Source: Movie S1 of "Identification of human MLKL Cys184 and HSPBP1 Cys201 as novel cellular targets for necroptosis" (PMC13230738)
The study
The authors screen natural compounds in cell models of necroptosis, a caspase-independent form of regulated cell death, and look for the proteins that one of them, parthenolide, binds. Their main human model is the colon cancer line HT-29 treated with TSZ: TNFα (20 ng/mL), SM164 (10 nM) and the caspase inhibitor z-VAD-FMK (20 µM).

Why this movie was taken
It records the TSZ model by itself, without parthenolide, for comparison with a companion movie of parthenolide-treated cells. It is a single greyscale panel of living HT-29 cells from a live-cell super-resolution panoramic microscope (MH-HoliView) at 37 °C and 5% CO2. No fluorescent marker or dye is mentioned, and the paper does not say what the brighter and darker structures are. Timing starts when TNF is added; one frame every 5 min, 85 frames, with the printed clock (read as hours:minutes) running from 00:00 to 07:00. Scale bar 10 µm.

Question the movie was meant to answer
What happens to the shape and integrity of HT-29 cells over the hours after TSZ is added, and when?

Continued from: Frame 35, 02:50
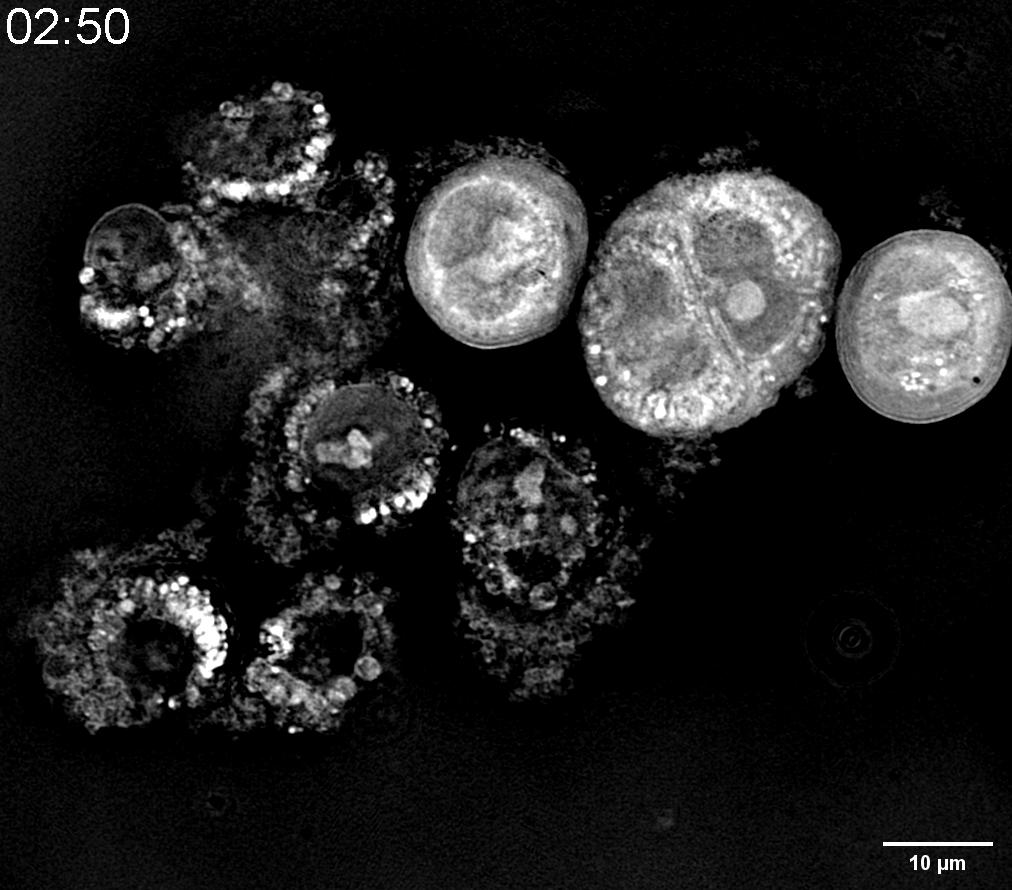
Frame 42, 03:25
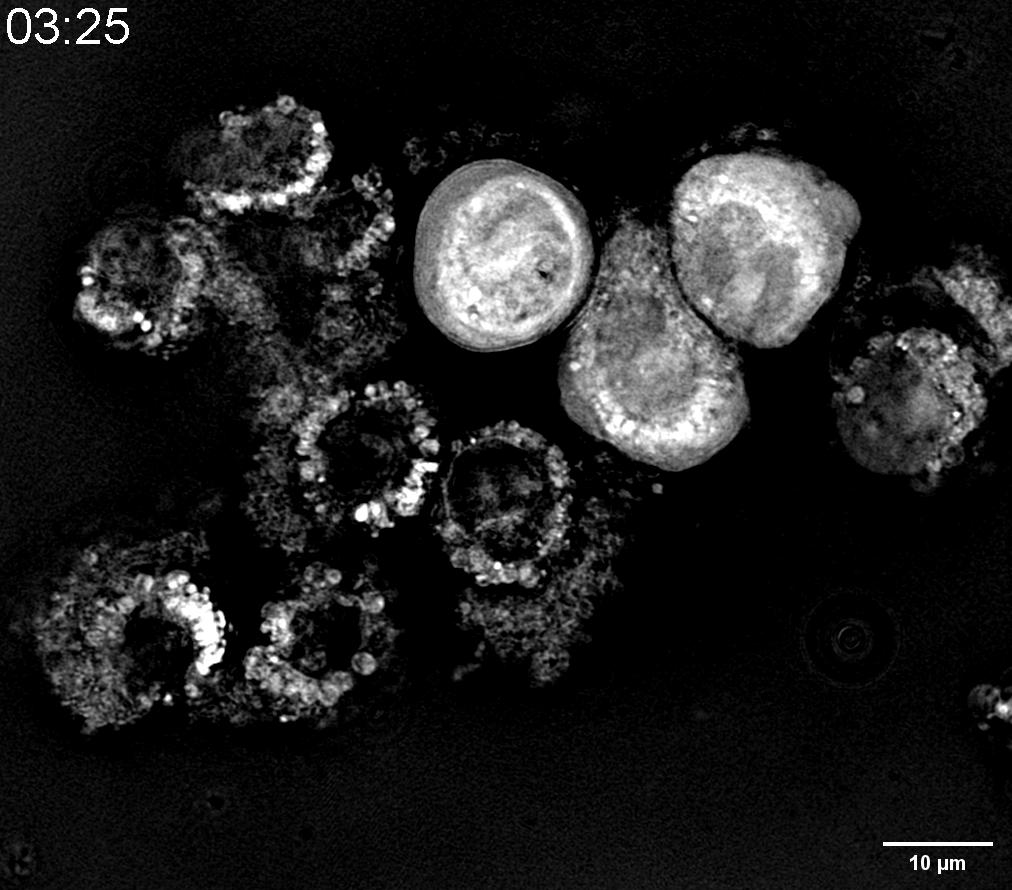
The smaller island has now lost its first HT-29 cell, about 85 minutes after the larger island's first lysis. The far end cell is dense and sharp-edged at 03:20 but by 03:25 is a granular ghost, its rounded nuclear remnant still holding a probable nucleolus. Its interior is rearranged between successive frames beforehand, probably because the poorly anchored cell was rolling; its outer edge had left the field, so swelling before rupture cannot be judged. The first end cell separated and rounded earlier yet survives, so the order of separation does not simply set the order of death.

The central pair also parts while its free margin sprouts many small blebs from 03:00 to 03:10. Its contact holds at 03:00, is notched at one end by 03:05 and at both by 03:10, and opens by 03:15. One cell keeps a tapered end, probably an anchor; its partner rounds and raises a bulge that smooths by 03:20, then another by 03:25. This fits contractile blebbing, but in other HT-29 necroptosis Annexin V-positive protrusions also appear 1.5–4.5 h in (PMC7305196), so early membrane damage is an alternative.

In the larger island's most recent ghosts, nucleoli fade and nuclear interiors darken over roughly half an hour, supporting slow loss of nuclear contents after abrupt plasma membrane failure, although focal drift could contribute.

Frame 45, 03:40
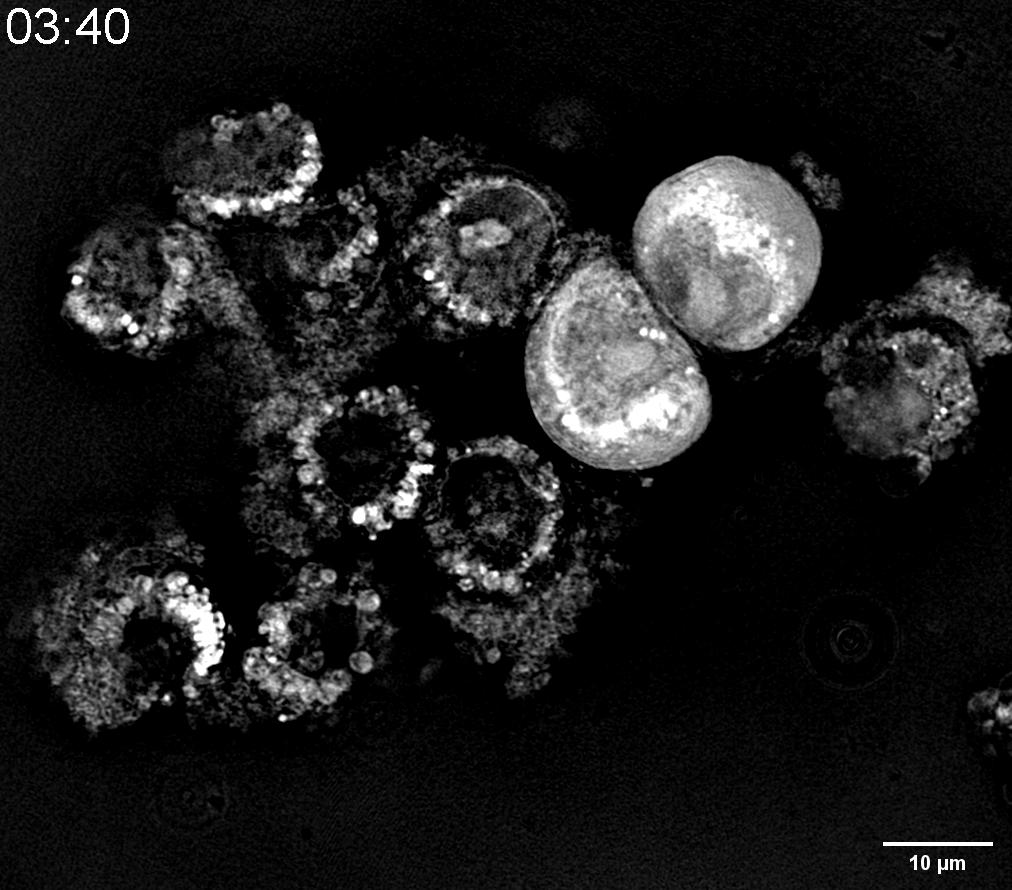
The first end cell of the smaller island has now lysed, leaving only the central pair intact among the eleven HT-29 cells. It is still dense at 03:30, when it has become oval with a smooth, organelle-poor zone on one side, probably cytosol displaced by contraction; its profile has not enlarged. By 03:35 its cytoplasm has emptied around a sharp nuclear envelope and nucleolus that persist at 03:40, again placing plasma membrane failure before nuclear loss. A faint arc outside the remnant at 03:35 may be lifted plasma membrane. This cell began blebbing about 85 minutes before its last intact frame and survived about 45 minutes after its bulges smoothed, so blebbing does not mark imminent rupture.

The tapered central cell draws in most of its tail by 03:40, leaving granular material near the tip, probably as its anchorage yields to cortical tension. Its partner resorbs its bulge by 03:30, and its organelles gather near the nucleus beside a widening smooth cytoplasmic zone. Without clear enlargement, this suggests internal reorganisation rather than swelling.

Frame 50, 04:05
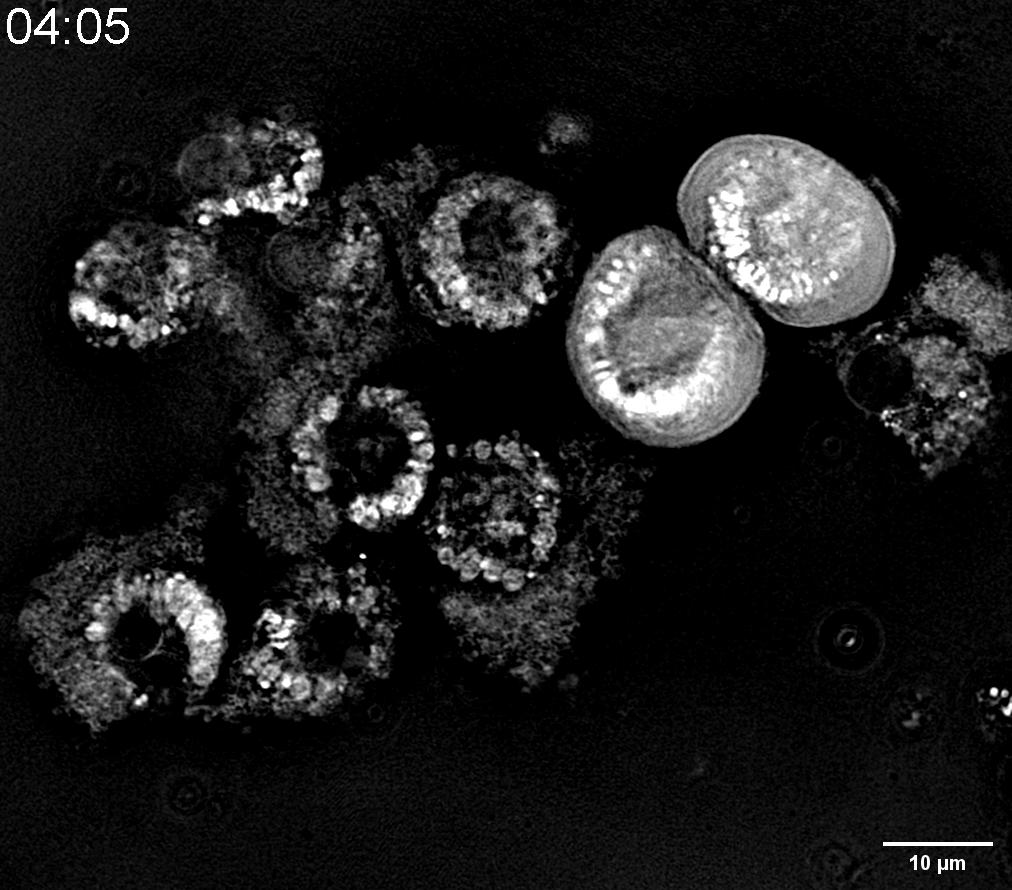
The last two HT-29 cells, the smaller island's central pair, are still intact about two hours after the first lysis, and no further cell has ruptured. They are still mechanically active. The rounded partner raises a smooth, organelle-poor bulge at 03:45, partly flattens it, swells there again by 03:55 and smooths by 04:05. The tapered cell forms its own bleb at 04:00 and takes it back within five minutes, while its taper blunts. Such rapid recovery fits actomyosin contraction behind a closed membrane. The pair also shifts together by several micrometres away from the first end cell's remnant, probably because anchorage is weak. The partner looks slightly longer, but its cytoplasm stays dense, so osmotic swelling is not established.

Between 03:50 and 03:55 several ghosts change together: the first end cell's nucleolus and envelope disappear while round nuclear outlines appear in others. This points to a focal shift, so my earlier inference of slow nuclear leakage deserves more caution.

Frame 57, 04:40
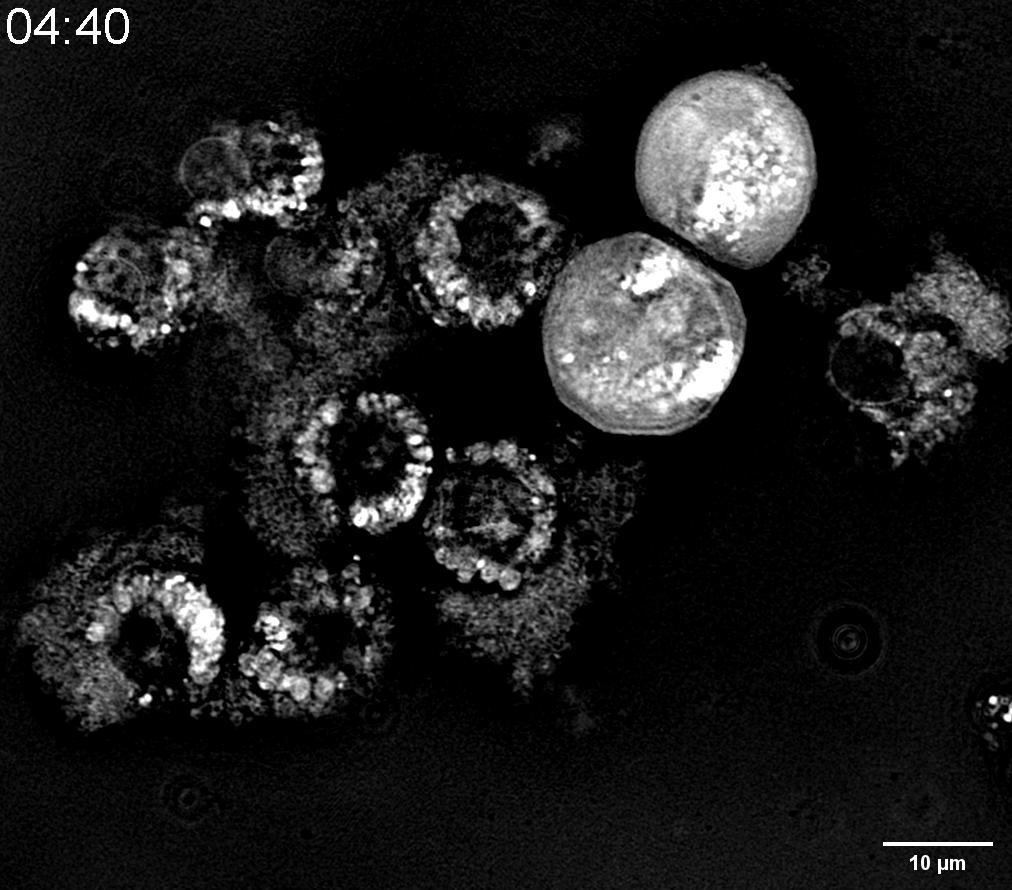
The last two HT-29 cells survive to 04:40, more than two and a half hours after the first lysis, and their main change is further rounding and loss of anchorage. The outer cell, which is the earlier rounded partner and lies farther from the larger island's remains, is oval at 04:05, briefly pointed at 04:15 and round by 04:20. It swings partway around the formerly tapered cell, still touching it over a shorter contact. The formerly tapered cell pushes out a broad, organelle-poor bulge at 04:10 that is mostly taken back by 04:15, again fitting contractile blebbing.

Nuclei and probable lipid droplets change position inside both cells, and the formerly tapered cell's nucleolus comes into view by 04:30. Rolling probably explains much of this, though internal rearrangement could contribute. The outer cell's cross-section shrinks by about a tenth while the other's stays similar, so neither shows clear osmotic swelling; both keep sharp margins and dense cytoplasm.

The ghosts keep their organelle remnants. Nuclear outlines remain visible in two of them at 04:40, reinforcing my caution about inferring nuclear leakage.

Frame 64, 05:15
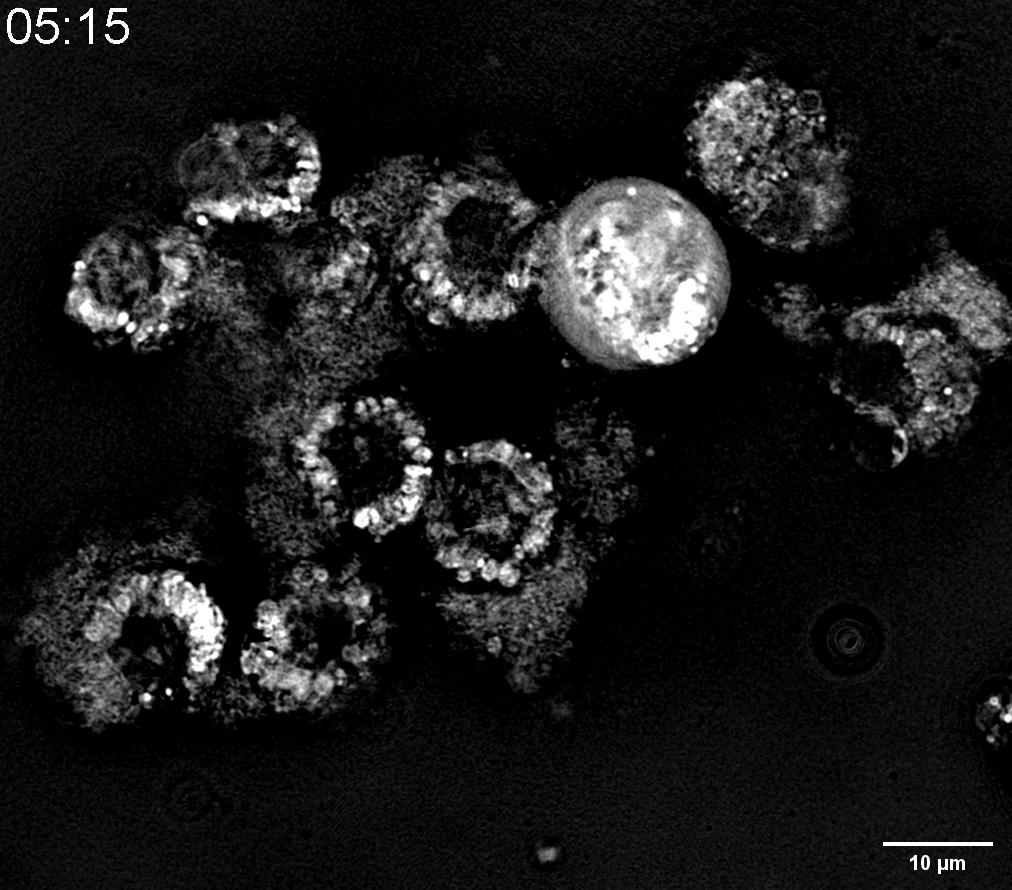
The outer of the last two HT-29 cells has now lysed, leaving one of the original eleven intact. It is still sharp-edged at 04:50 and by 04:55 is a granular ghost, in which a dim round zone, probably its nucleus, shows by 05:00. Plasma membrane failure therefore stays abrupt even about three hours after the first lysis, so cells seem to differ mainly in when they reach this point. Between 04:45 and 04:50 its profile widens by about 9% in area and its interior pales modestly; brief osmotic swelling is possible, though rolling could look the same.

The survivor gathers its organelles inward, leaving a smooth crescent by 04:50 that spreads around much of the margin by 05:00, bulges at 05:05 and smooths by 05:10. By 05:15 droplets again lie near one edge. Without enlargement, this probably reflects cortical contraction and rolling behind an intact membrane. The cell also shifts against the first end cell's ghost, showing weak anchorage. Simultaneous changes across old ghosts at 05:15 again suggest a focal shift, not further decay.

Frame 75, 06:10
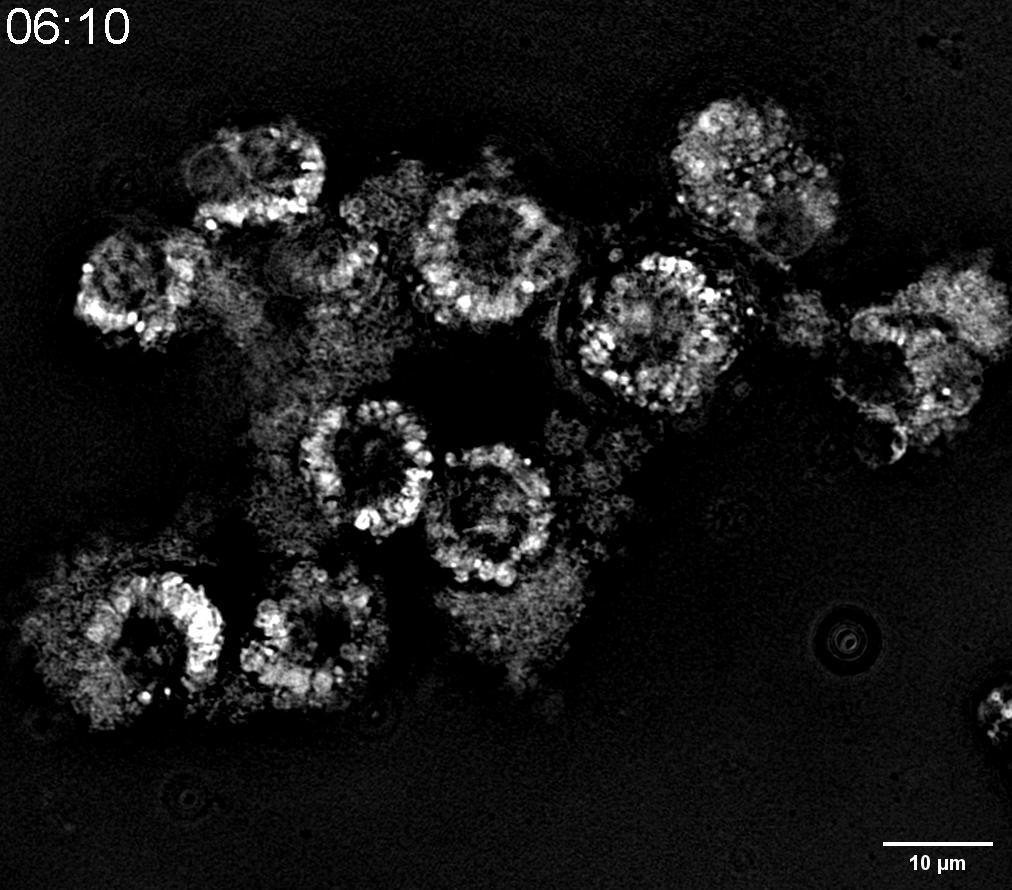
The last intact HT-29 cell has now lysed, so all eleven cells have lost their integrity about six hours after TSZ and four hours after the first rupture. It is still whole at 05:55, and by 06:00 it is a ghost, its droplets and rounded organelles ringing a dim probable nucleus. Droplet clusters keep roughly their former arrangement, which favours escape of soluble contents over detachment. Faint arcs outside the organelles persist to 06:10, probably torn or lifted plasma membrane.

Beforehand, the organelle-poor zone moves around the margin and small, dark round spots, possibly vacuoles, become more evident by 05:35. From 05:25 to 05:55 the cell pales progressively, by about a fifth, while the neighbouring ghosts keep their contrast, so this is not a change in illumination or display. Its profile widens by only about 5%. The interior was therefore probably being diluted, or leaking, before the margin failed, although a rise in height through the focal plane could contribute; ballooning is not established.

The older ghosts keep their granular remnants, and the outer cell's round nuclear outline becomes clearer. Lysis thus remains abrupt in each cell but staggered across the population, probably because cells reach the MLKL threshold at different times.

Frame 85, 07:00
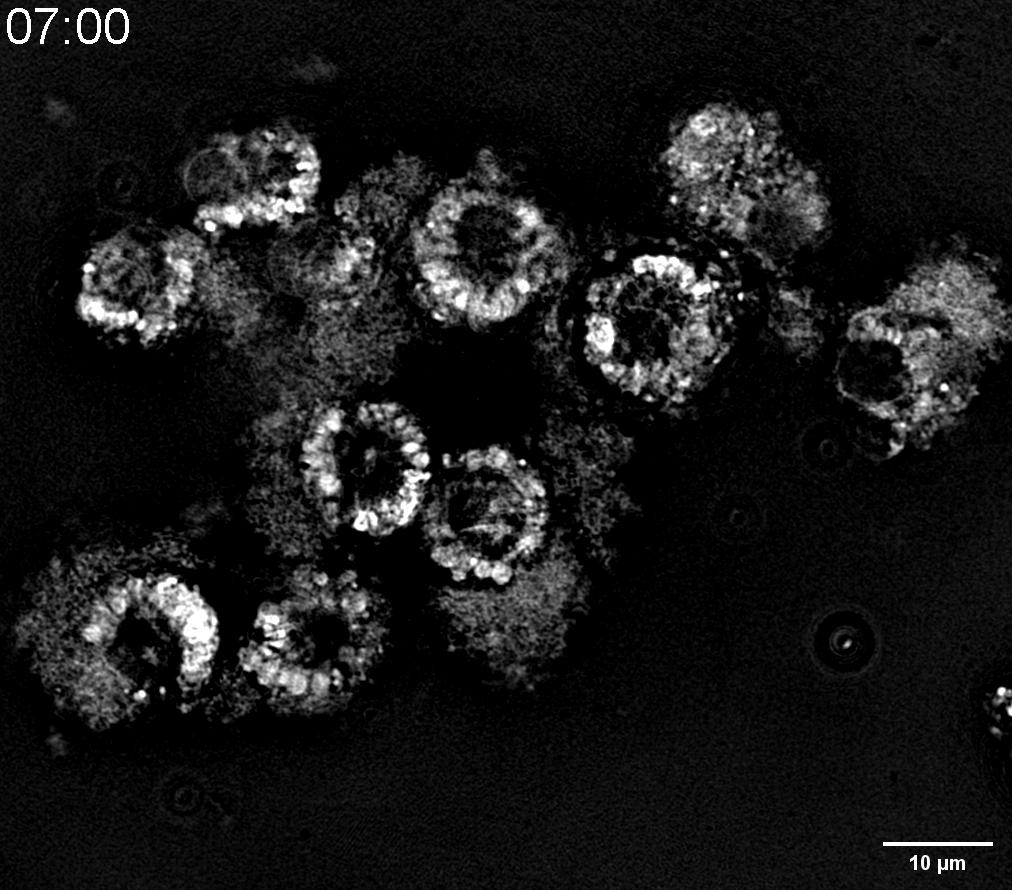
The HT-29 cells have finished lysing, and what remains is slow decay of the remnants, clearest in the last cell to rupture. Its central zone, probably the nucleus, still holds hazy material at 06:10. Dark gaps open there from about 06:15, a thin internal line, perhaps a folded envelope, stands out by 06:25, and the centre is mostly dark from 06:45 to 07:00, having lost about two thirds of its signal since 06:10. Its ring of droplets and organelles largely stays in place, and most older ghosts change little in contrast or sharpness, so slow loss of nuclear contents after plasma membrane failure regains some support. Focus may still contribute, since the neighbouring outer cell's nuclear outline blurs. The probable membrane arcs around the last cell also fade.

No ghost regains a sharp margin or dense cytoplasm. In this field, TSZ is followed by dissociation from 00:25 and abrupt, staggered lysis from about 02:00 to 06:00. This fits necroptosis, although the movie measures neither MLKL nor membrane permeability and has no untreated control.

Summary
TNFα with SM164 and z-VAD is known to free RIPK1 while blocking caspase-8, so that RIPK3 can activate MLKL, which permeabilises the plasma membrane. Here eleven HT-29 cells in two islands first lose adhesion, then lyse. The seven-cell island splits from 00:25 and is fully separated by 01:00; the four-cell island starts parting at about 01:25 and its central pair separates by 03:15. Rounded cells keep sharp margins and dense cytoplasm, and several bleb reversibly, probably by actomyosin contraction behind a closed membrane, although HT-29 cells in necroptosis are also known to form Annexin V-positive protrusions (PMC7305196). The first cell ruptures between 01:55 and 02:00, and the larger island is lost by 02:50. The smaller island's cells lyse between 03:20 and 06:00. Each collapse takes no more than one frame interval and leaves organelles, probable lipid droplets and often a nuclear outline, as expected if soluble contents escape through a failed plasma membrane. By 07:00 only decaying remnants remain.

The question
The movie answers clearly for visible shape and integrity in this field. Cells separate and round from 00:25, while still appearing intact (01:45), then lose integrity abruptly and asynchronously from 02:00 to 06:00. At 02:50 seven ghosts lie beside four intact cells; at 04:05 two cells survive; at 07:00 none does. It answers only partly whether swelling precedes rupture. One cell gains about 16% in area and pales by 02:45, another lifts a thin bulge by 02:35, and the last pales by about a fifth over its final half hour while widening only about 5%; others, including the first, show no measurable change. Brief swelling could still fall between frames. A second TSZ movie repeats dissociation before lysis and shows a cell ballooning for over an hour, so swelling can be slow in this model. In the companion movie four parthenolide-treated cells stay joined and intact for six hours under TSZ, so neither event is simply a product of imaging. Mechanism is not established, because MLKL and permeability are unmeasured and no untreated or vehicle control is shown.

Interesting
1. Dissociation precedes lysis by at least an hour in the larger island, and the island that splits first dies first. In other HT-29 work MLKL phosphorylation rises at 1.5–3 h, MLKL gathers with tight junction proteins, and loosening ZO-1 sensitises epithelial cells to necroptosis (PMC7305196). The splitting here starts earlier than that, so lost contacts might speed death, or both might follow shared signalling. The order is clear, causation very uncertain with two islands. Test with RIPK1, RIPK3 or MLKL inhibition, single-drug and vehicle controls, and ZO-1 and E-cadherin imaging.

2. Nuclear envelopes and nucleoli often outlast the cell margin, suggesting that the plasma membrane fails first and nuclear contents escape later. I am fairly confident of the first step, less of the second because focus shifts, although the last ghost's centre darkens while older ghosts stay steady. Test with three-dimensional imaging of cytosolic and nuclear fluorescent proteins plus a membrane-impermeant DNA dye.

3. Ghosts acquire rings of rounded bodies around the nucleus, perhaps swollen mitochondria mixed with lipid droplets. The rearrangement is visible in several ghosts, but identity is a guess. Test with mitochondrial and lipid dyes at intervals of seconds across rupture.

